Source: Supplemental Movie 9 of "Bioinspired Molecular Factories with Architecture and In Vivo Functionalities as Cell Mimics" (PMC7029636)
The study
The authors load human HepG2 liver carcinoma cells with artificial organelles, then chemically induce the cells to shed giant plasma membrane vesicles (GPMVs), micrometre-sized compartments with the donor cell's membrane and cytosol. They call vesicles carrying artificial organelles molecular factories (MFs). The organelles are polymer vesicles (polymersomes, about 120 nm) containing horseradish peroxidase, with the bacterial porin OmpF in their membrane.

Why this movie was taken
It is an in vitro enzyme test of vesicles with OmpF-equipped organelles, supplied with the nonfluorescent substrate Amplex UltraRed. Red reports the resorufin-like product (label "RLP") of the peroxidase reaction, which needs hydrogen peroxide. The text says a 543 nm laser was used to raise reactive oxygen species locally. Confocal fluorescence is overlaid on a grey transmitted-light image. One field is shown at a time; the first and last frames differ in field, and the last is labelled "MF-GPMV". Whether an unlabelled opening part is a control is not stated. Scale bar 10 µm; frame interval not given.

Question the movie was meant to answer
Does red signal change in the vesicles over time, and if so where, and does it differ between vesicles?

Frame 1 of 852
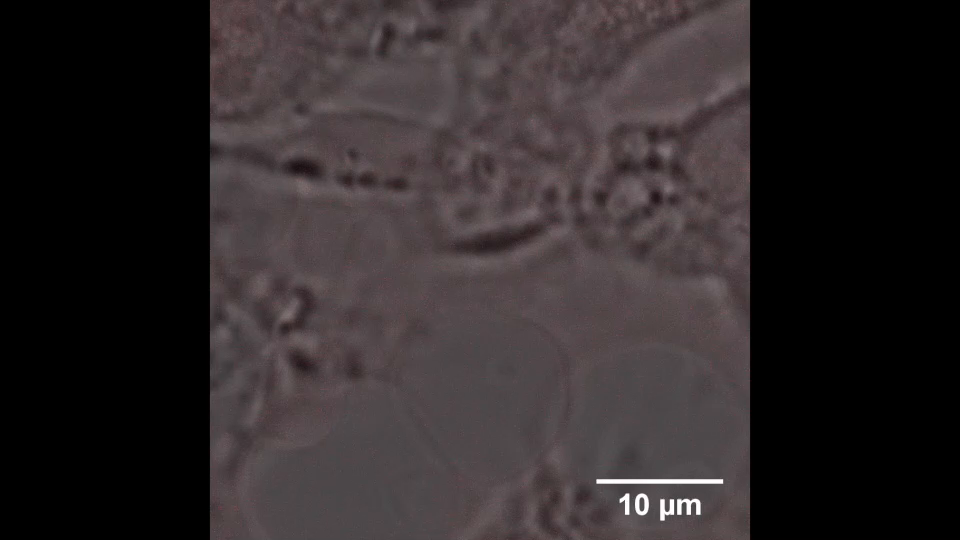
The donor HepG2 cells have already shed, or are still attached to, giant plasma membrane vesicles: at least three smooth, rounded compartments, roughly 13 to 18 µm across, lie beside granular, refractile cell material. Their thin boundaries and nearly featureless interiors fit a plasma membrane enclosing cytosol without large organelles. Polymersomes of about 120 nm would be too small to resolve here, so this image cannot show whether these vesicles carry any.

In a loaded vesicle, Amplex UltraRed and hydrogen peroxide must cross the vesicle membrane, then pass through OmpF pores in the polymer shell to reach the trapped peroxidase. The enzyme uses peroxide to oxidise the substrate into the resorufin-like product, which can leave through the same pores and spread in the vesicle lumen. Illumination at 543 nm is meant to supply reactive oxygen species locally, so the test is whether peroxide supply switches on this nested reaction.

For now there is no clear product accumulation in the vesicles. The large lumens carry well under half the signal of the surrounding medium, so their membranes probably keep the weakly fluorescent medium out, while the granular cell regions carry a faint speckle, perhaps background product or autofluorescence. This opening field is unlabelled, so it may or may not be a control.

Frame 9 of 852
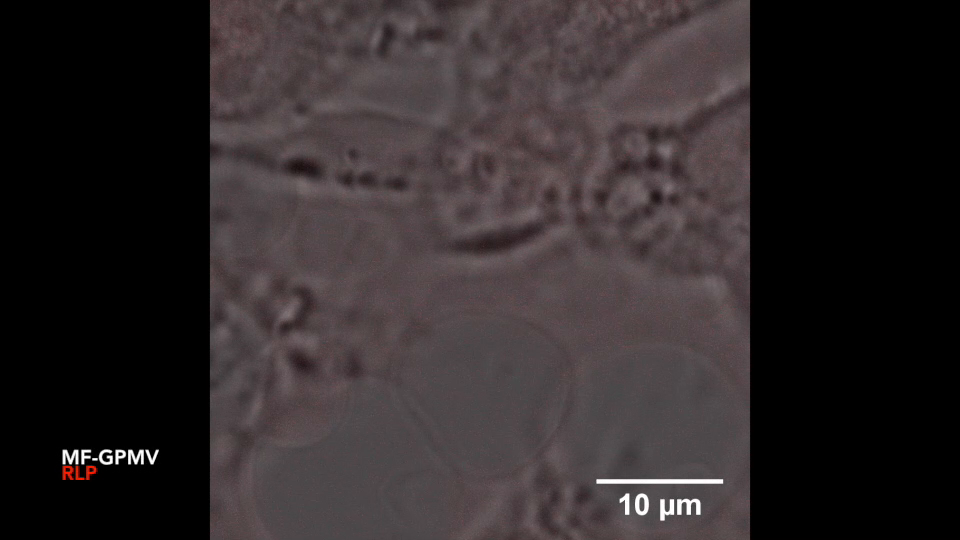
The vesicles have not visibly switched on product formation. The lumens of the large GPMVs stay as low in resorufin-like product as before, still well below the faint signal in the surroundings and granular cell material. A label now identifies this field as MF-GPMV, so these vesicles belong to a molecular-factory sample. That does not settle whether it is a control, because the paper's companion movie listed as carrying organelles without OmpF bears the same label. The peroxidase may still lack peroxide or substrate, or these particular vesicles may carry few organelles; the frames cannot separate these.

The vesicles are not all alike: a smaller one, about 6 to 7 µm across and wedged between the granular debris and a large vesicle, has a lumen at about the medium's level and so carries more signal than its big neighbours. It looked so at the start, so this is a standing difference, not a rise.

The large vesicles shift and reshape by under a micrometre while the cell material stays put, as expected of soft compartments, probably no longer held by a cortex. Drift or thermal motion would suffice.

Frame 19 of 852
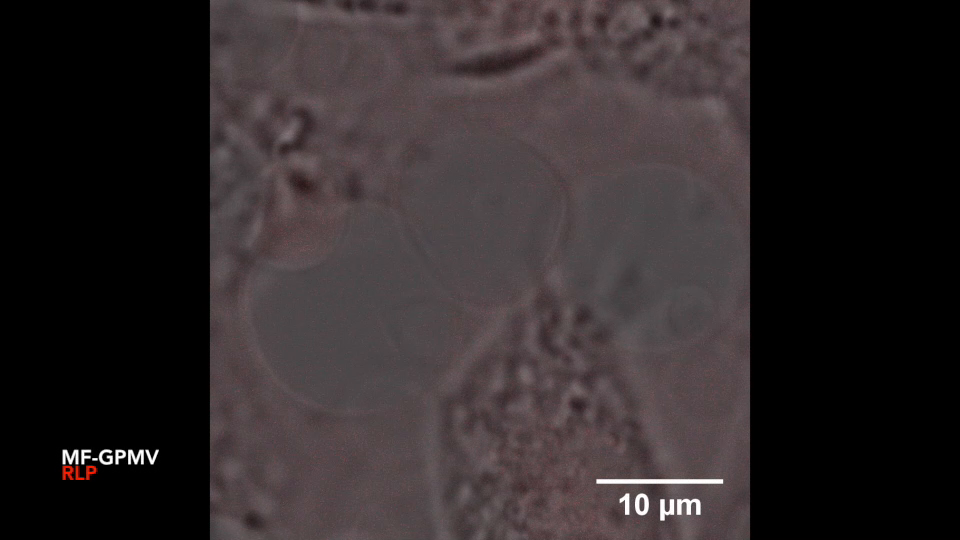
The small vesicle wedged beside the granular debris is starting to accumulate resorufin-like product. Its lumen, until now level with the medium, rises clearly above it, while its large neighbours remain far below the surroundings and the medium stays the same. That contrast makes repositioning or focus alone an unlikely cause. This vesicle probably holds more active organelles or gets more peroxide or substrate, and its membrane retains some product. Residual cell peroxidases, esterases that split the substrate, or autofluorescence could also contribute.

The cells and vesicles all move together, so the field was repositioned and nothing migrated. This brings the large vesicles into full view, along with a tapered granular cell whose faint speckle shows that signal is not confined to vesicles. The small vesicle bulges into its larger neighbour without mixing contents, as expected if they are separate compartments pressed together, though overlap in depth could look similar. Faint rounded outlines within two large vesicles may be enclosed or overlying smaller ones.

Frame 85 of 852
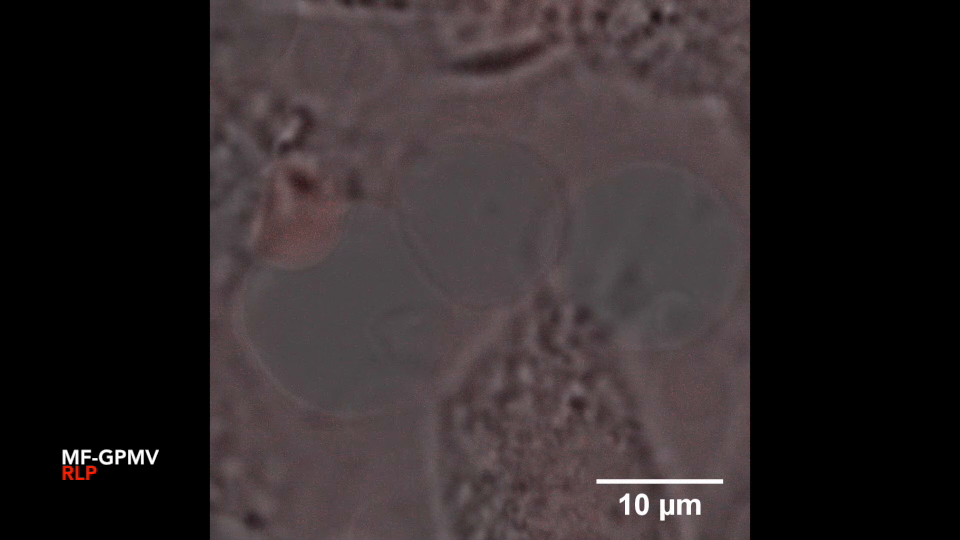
The small vesicle beside the granular debris keeps accumulating resorufin-like product. Its lumen brightens gradually, fastest early and then more slowly, and ends at about twice the medium's level, as expected of a reaction turning over substrate under continued illumination. The signal fills the lumen fairly evenly, so product spreads through the cytosol faster than it is made; the individual sources cannot be seen, so this movie cannot tell product leaving organelles through OmpF from product made in the cytosol.

The signal stops sharply where this vesicle presses on its large neighbour, so product is made faster than it escapes, and the two lumens stay separate. The large vesicles remain flat and far below the surroundings under the same illumination, and the medium rises only slightly. That argues against uniform photo-oxidation of the substrate and suggests the large vesicles hold few or no active organelles, or admit little substrate. The small vesicle could still be a bleb connected to the adjacent cell, receiving product or endogenous enzyme from it.

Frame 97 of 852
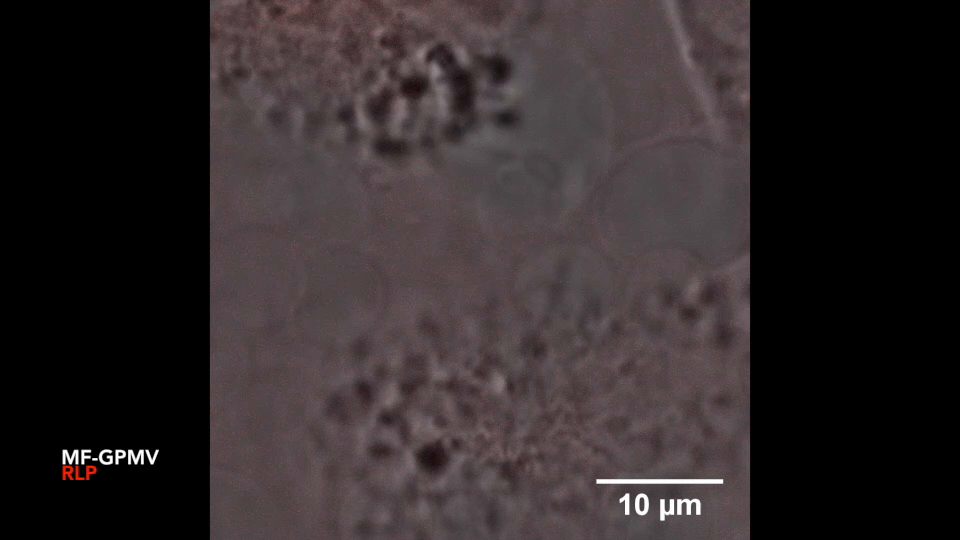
The small vesicle kept its resorufin-like product until it left view, with its lumen still clearly redder than its large neighbour's. The stage then moved to another part of the sample, so the loss of that signal is neither leakage nor bleaching; the slanted cell shapes during the move come from scanning a moving sample.

The new vesicles, beside other granular cells, show no comparable accumulation. Two larger ones, one against a cluster of dark granules, have lumens slightly below the surroundings, like the large vesicles before. Other thin-walled outlines nearly match the surroundings, perhaps because they are out of the focal plane or more permeable to fluorescent molecules.

These vesicles have probably had little 543 nm exposure, so they may offer a fresh starting point. If some redden now, that would fit light-supplied peroxide; if few do, uneven organelle loading becomes likelier. The upper cell carries diffuse red speckle, so cell-derived signal still needs to be ruled out.

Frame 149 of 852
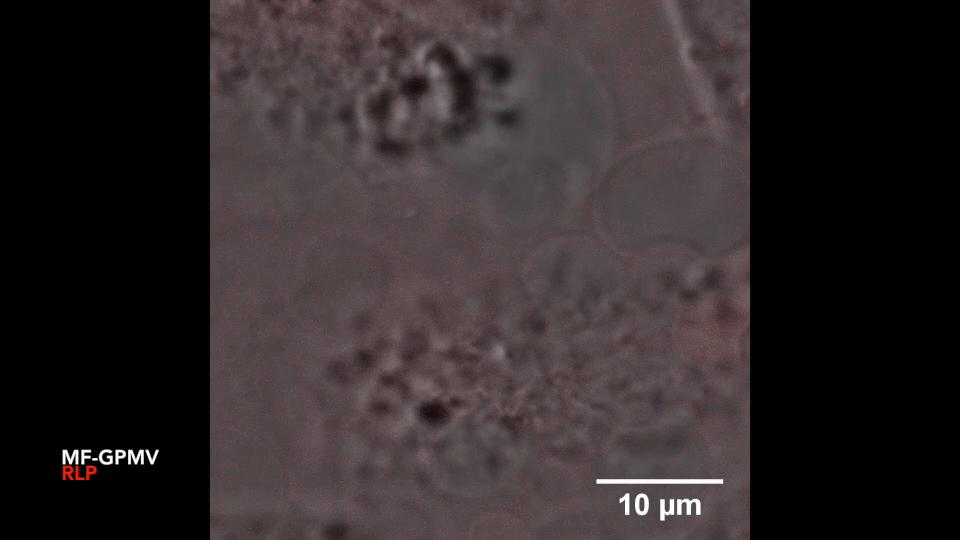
A new site of resorufin-like product is emerging in this second field: a diffuse, roughly rounded patch about 4 to 5 µm across among the dark granules at the margin of the lower cell, partly cut by the edge of the scanned area. It was barely distinguishable when the field came into view and strengthened steadily to nearly twice the medium's level, even through a brief focus shift. A slow rise at a fresh site fits peroxidase turning over substrate as light supplies peroxide, as in the first small vesicle.

Whether this patch is a vesicle lumen is unclear, because no complete membrane outline surrounds it; it could be a bleb or a cell region with organelles or endogenous enzyme activity. The upper cell behaves in the opposite way: its signal starts well above the medium and loses about half of that excess, part of it during the focus shift. Its signal therefore looks older than this illumination, and bleaching or focus is removing or hiding it faster than any new product appears.

The large vesicles stay below the surroundings despite the same illumination, which strengthens the case for uneven organelle loading or substrate entry. The lower cell's apparent flattening reflects stage movement during the scan, not contraction.

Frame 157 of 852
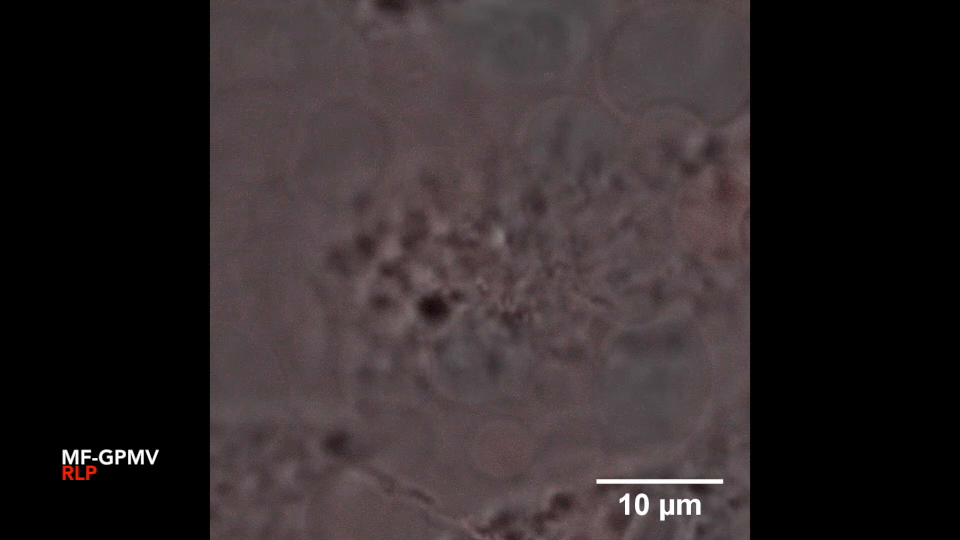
The system made no clear new burst of product here. The cells and vesicles all shift together because the stage moved, and the resorufin-like product already at the lower cell's margin travels with its granules at about the same strength. The patch now reads as a rounded area about 5 by 7 µm with a fairly smooth edge away from the granules, so a vesicle or bleb lying against the cell becomes more likely than scattered cytoplasmic signal. A complete membrane still cannot be traced, and endogenous peroxidase remains possible.

The move brings more vesicles into view, and they differ again. One about 9 µm across beside the lower cell has a lumen below the surroundings, whereas a separate one of about 5 µm nearby looks very slightly redder than the medium. That small vesicle may be a weak producer, but it has only just come into full view, so no rise can be claimed. The redder compartments so far have been small; whether size matters or loading simply varies is unknown.

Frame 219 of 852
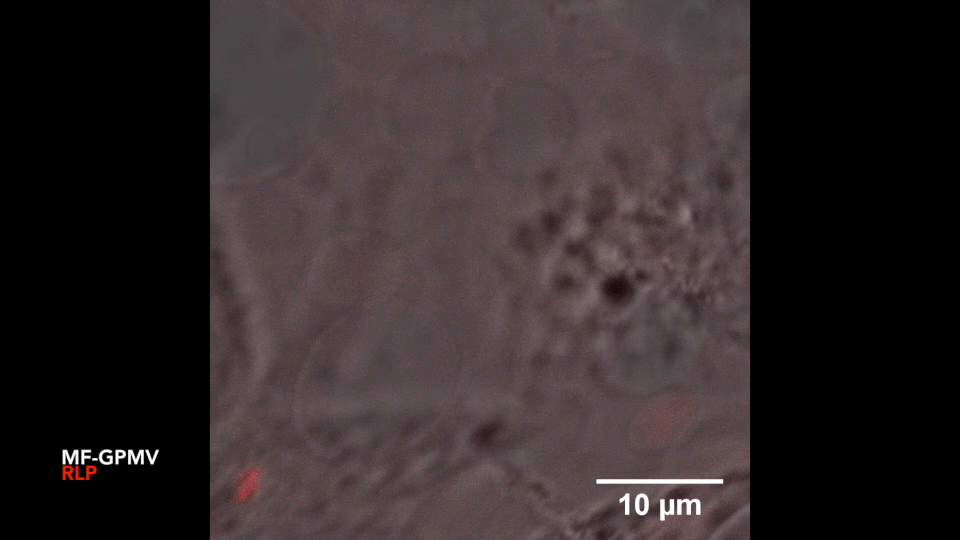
The small, roughly 5 µm vesicle that looked like a weak producer is accumulating resorufin-like product. Its lumen becomes distinctly brighter soon after the last note and, after a pause, climbs further to about twice the medium's level, while the surrounding medium does not follow. The signal stays inside a round outline with no cell attachment visible in this plane, which weakens the idea that product must come from a connected cell. Peroxidase inside the vesicle, perhaps in its organelles, or an enzyme carried over in the donor cytosol could make it. A slight focus change could add to the early rise.

The stage move also reveals a compact, much brighter body, about 1.5 by 3 µm, within granular cell material. It enters already bright and stays so, so no turnover can be inferred. Its irregular shape suggests clustered organelles or an endocytic compartment, or perhaps autofluorescence, rather than a vesicle lumen. The large vesicle nearby shows no accumulation, and a faint 6 µm neighbour is only marginally above the medium. The slanted vesicle shapes now come from renewed stage movement.

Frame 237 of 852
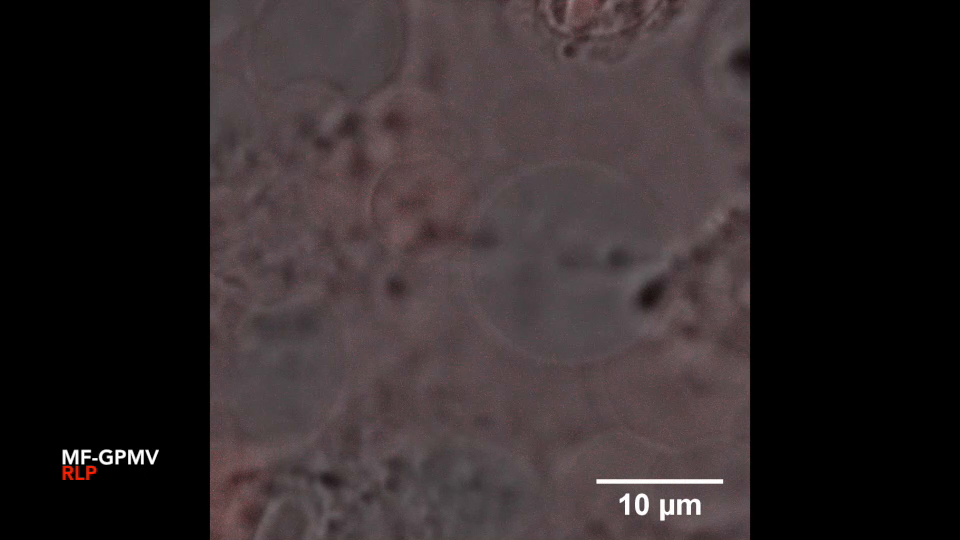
A group of compartments at the end of the lower cell is beginning to fill with resorufin-like product. The thin-walled compartment of about 8 µm, pressed between granular material and the largest vesicle, rises from just above the medium to well above it while the medium stays level. A 5 to 6 µm neighbour is already brighter than the medium and gains slightly, and a large compartment entering beside another cell margin is also a little above the medium. Cell material overlies parts of this group, so its contribution cannot be separated.

The rounded patch followed earlier at this cell margin returns beside the 8 µm compartment, but it comes back with less than half its former excess over the medium and then strengthens again. Product may have drained or spread while this spot lay outside the 543 nm field and formed again under light; a small difference in focus could also explain the loss.

The small producer holds its product about as strongly as before until stage movement carries it out of view, so its disappearance is neither leakage nor bleaching. The roughly 9 µm neighbour and a newly centred vesicle of about 16 µm both keep lumens below the surroundings, probably because of few active organelles or poor substrate entry. A refractile cell and a granular cell margin also carry signal, so endogenous enzyme or autofluorescence remains possible.

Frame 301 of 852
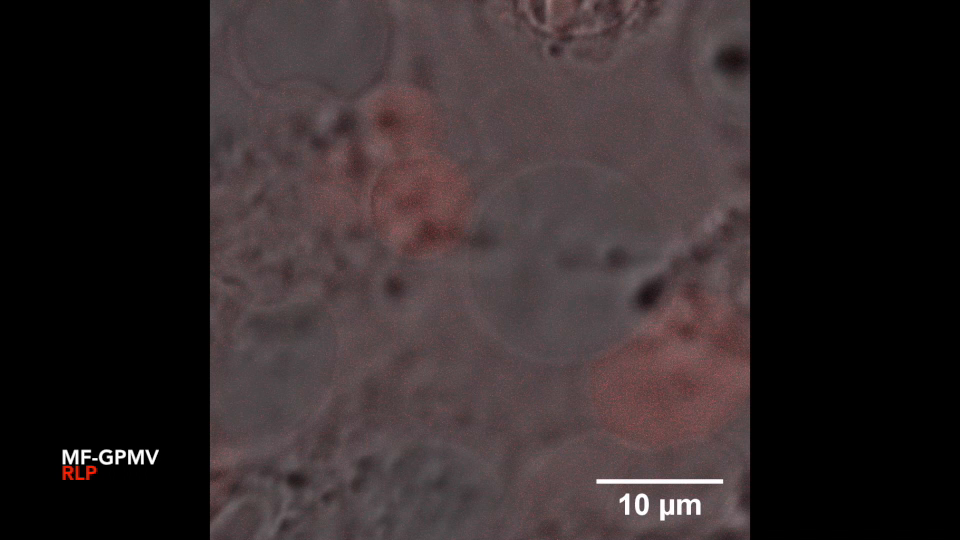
Several vesicles make product together while the sample is nearly stationary, the clearest response so far. The thin-walled 8 µm compartment, its roughly 5 to 6 µm neighbour and a compartment more than 12 µm across against the granular cell margin all start above the medium and rise in parallel, with no clear delay between them. The 8 µm compartment leads at the start, but the large one gains most and nearly catches it. The patch of granular material beside them also brightens, roughly doubling its excess over the medium. The large producer weakens my hint that only small vesicles react; organelle loading or substrate entry, rather than size, probably sets activity.

The large producer climbs fastest in the first half and then slows to less than half that rate, perhaps because substrate runs low, peroxide inactivates the enzyme, or leakage and bleaching catch up with production. Its product stops at the border with the 16 µm vesicle, which stays below the surroundings, and the medium barely changes, so light alone is not enough. A bright area at another granular cell margin fades slightly under the same light, so not every signal is fresh product. Signal also rises in the granular material adjoining the large producer, so product or enzyme from an attached cell remains possible.

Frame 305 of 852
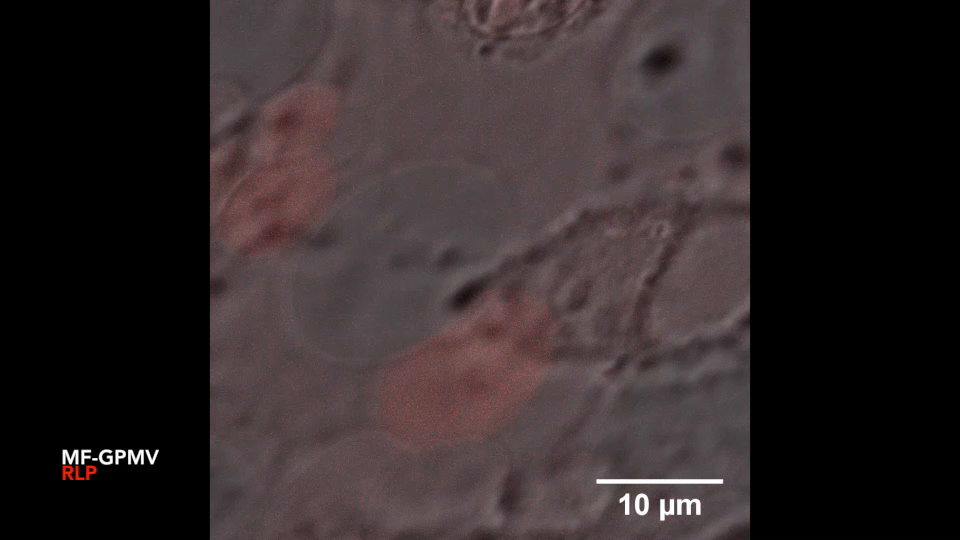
The producers keep their resorufin-like product but show no new rise. Everything travels together and the round vesicles look slanted, so the stage is moving during the scan and the vesicles are not deforming.

The move brings the whole of the large producer into view, and its product proves confined: it fills the lumen and the granular material overlapping its upper part, then stops abruptly against a granular cell whose body is barely redder than the medium. A separate vesicle lumen, or a bleb poorly connected to that cell, would explain this, and it weakens my suggestion that the cell supplies the product. However, the limit beside the cell lies close to where the scanned field ended before, so the cell beyond it has probably had little 543 nm exposure. Its weak signal therefore cannot exclude endogenous peroxidase; a rise there under continued light would revive that explanation.

The 16 µm vesicle remains below the surroundings, still separate from the producers pressing on either side.

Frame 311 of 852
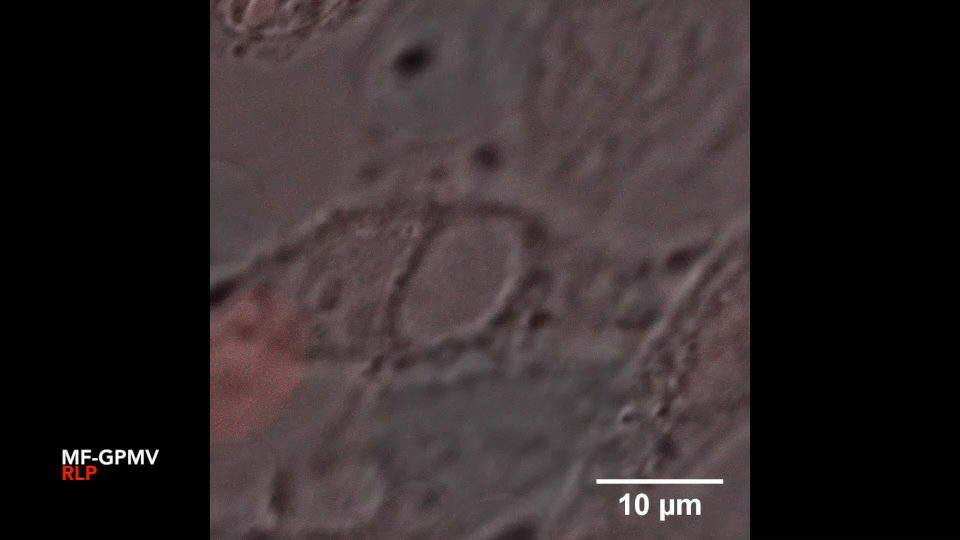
The vesicles and cells show no new burst of product formation; the stage has carried everything by roughly 20 µm while the sample held still at first. The large producer keeps its resorufin-like product at similar strength, and its edge against the granular cell stays sharp, so product is still not visibly spreading into that cell. This interval is too short to tell whether the cell will redden under its new illumination.

The move reveals compartments with little previous exposure. A clear oval of about 8 by 10 µm, enclosed by the cell's thick margin, nearly matches the medium; it could be a vacuole, a nucleus or an overlapping vesicle. A broad area below the cell and the vesicle overlying a dark granule are both below the medium, like the earlier inactive GPMVs. The granular cell newly exposed at the far side already carries faint red signal on entry, so some cell-associated signal probably predates local illumination, as background product or autofluorescence.

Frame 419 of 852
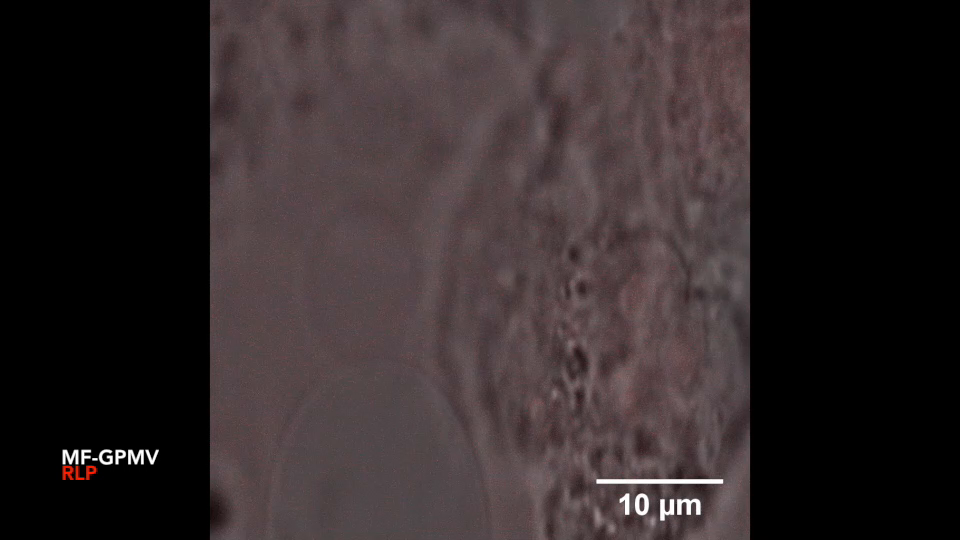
The large GPMVs here do not start making product: over the longest nearly still stretch in this new area, two vesicles of about 17 µm keep lumens at roughly half the medium's level. Illumination alone is again not enough. They probably hold few active organelles or admit little substrate, and lumens that stay this distinct suggest membranes still intact enough to keep the medium's weak fluorescence out. A third vesicle, about 11 µm, lies slightly closer to the medium's level but shows no rise either.

The tapered granular cell beside them enters with bright patches in its body, which lose about half of their excess over the medium, fast at first and then more slowly. A decline of that shape looks like bleaching of signal that was already there, such as earlier product, endocytosed organelles or autofluorescence, rather than fresh turnover, though leakage, focus or partial exit from view may contribute. One large vesicle lies flattened against a thin process of this cell without brightening, so no product transfer is evident. The final stretched vesicle reflects stage movement. The earlier large producer has left view, so whether its neighbouring cell responds remains untested.

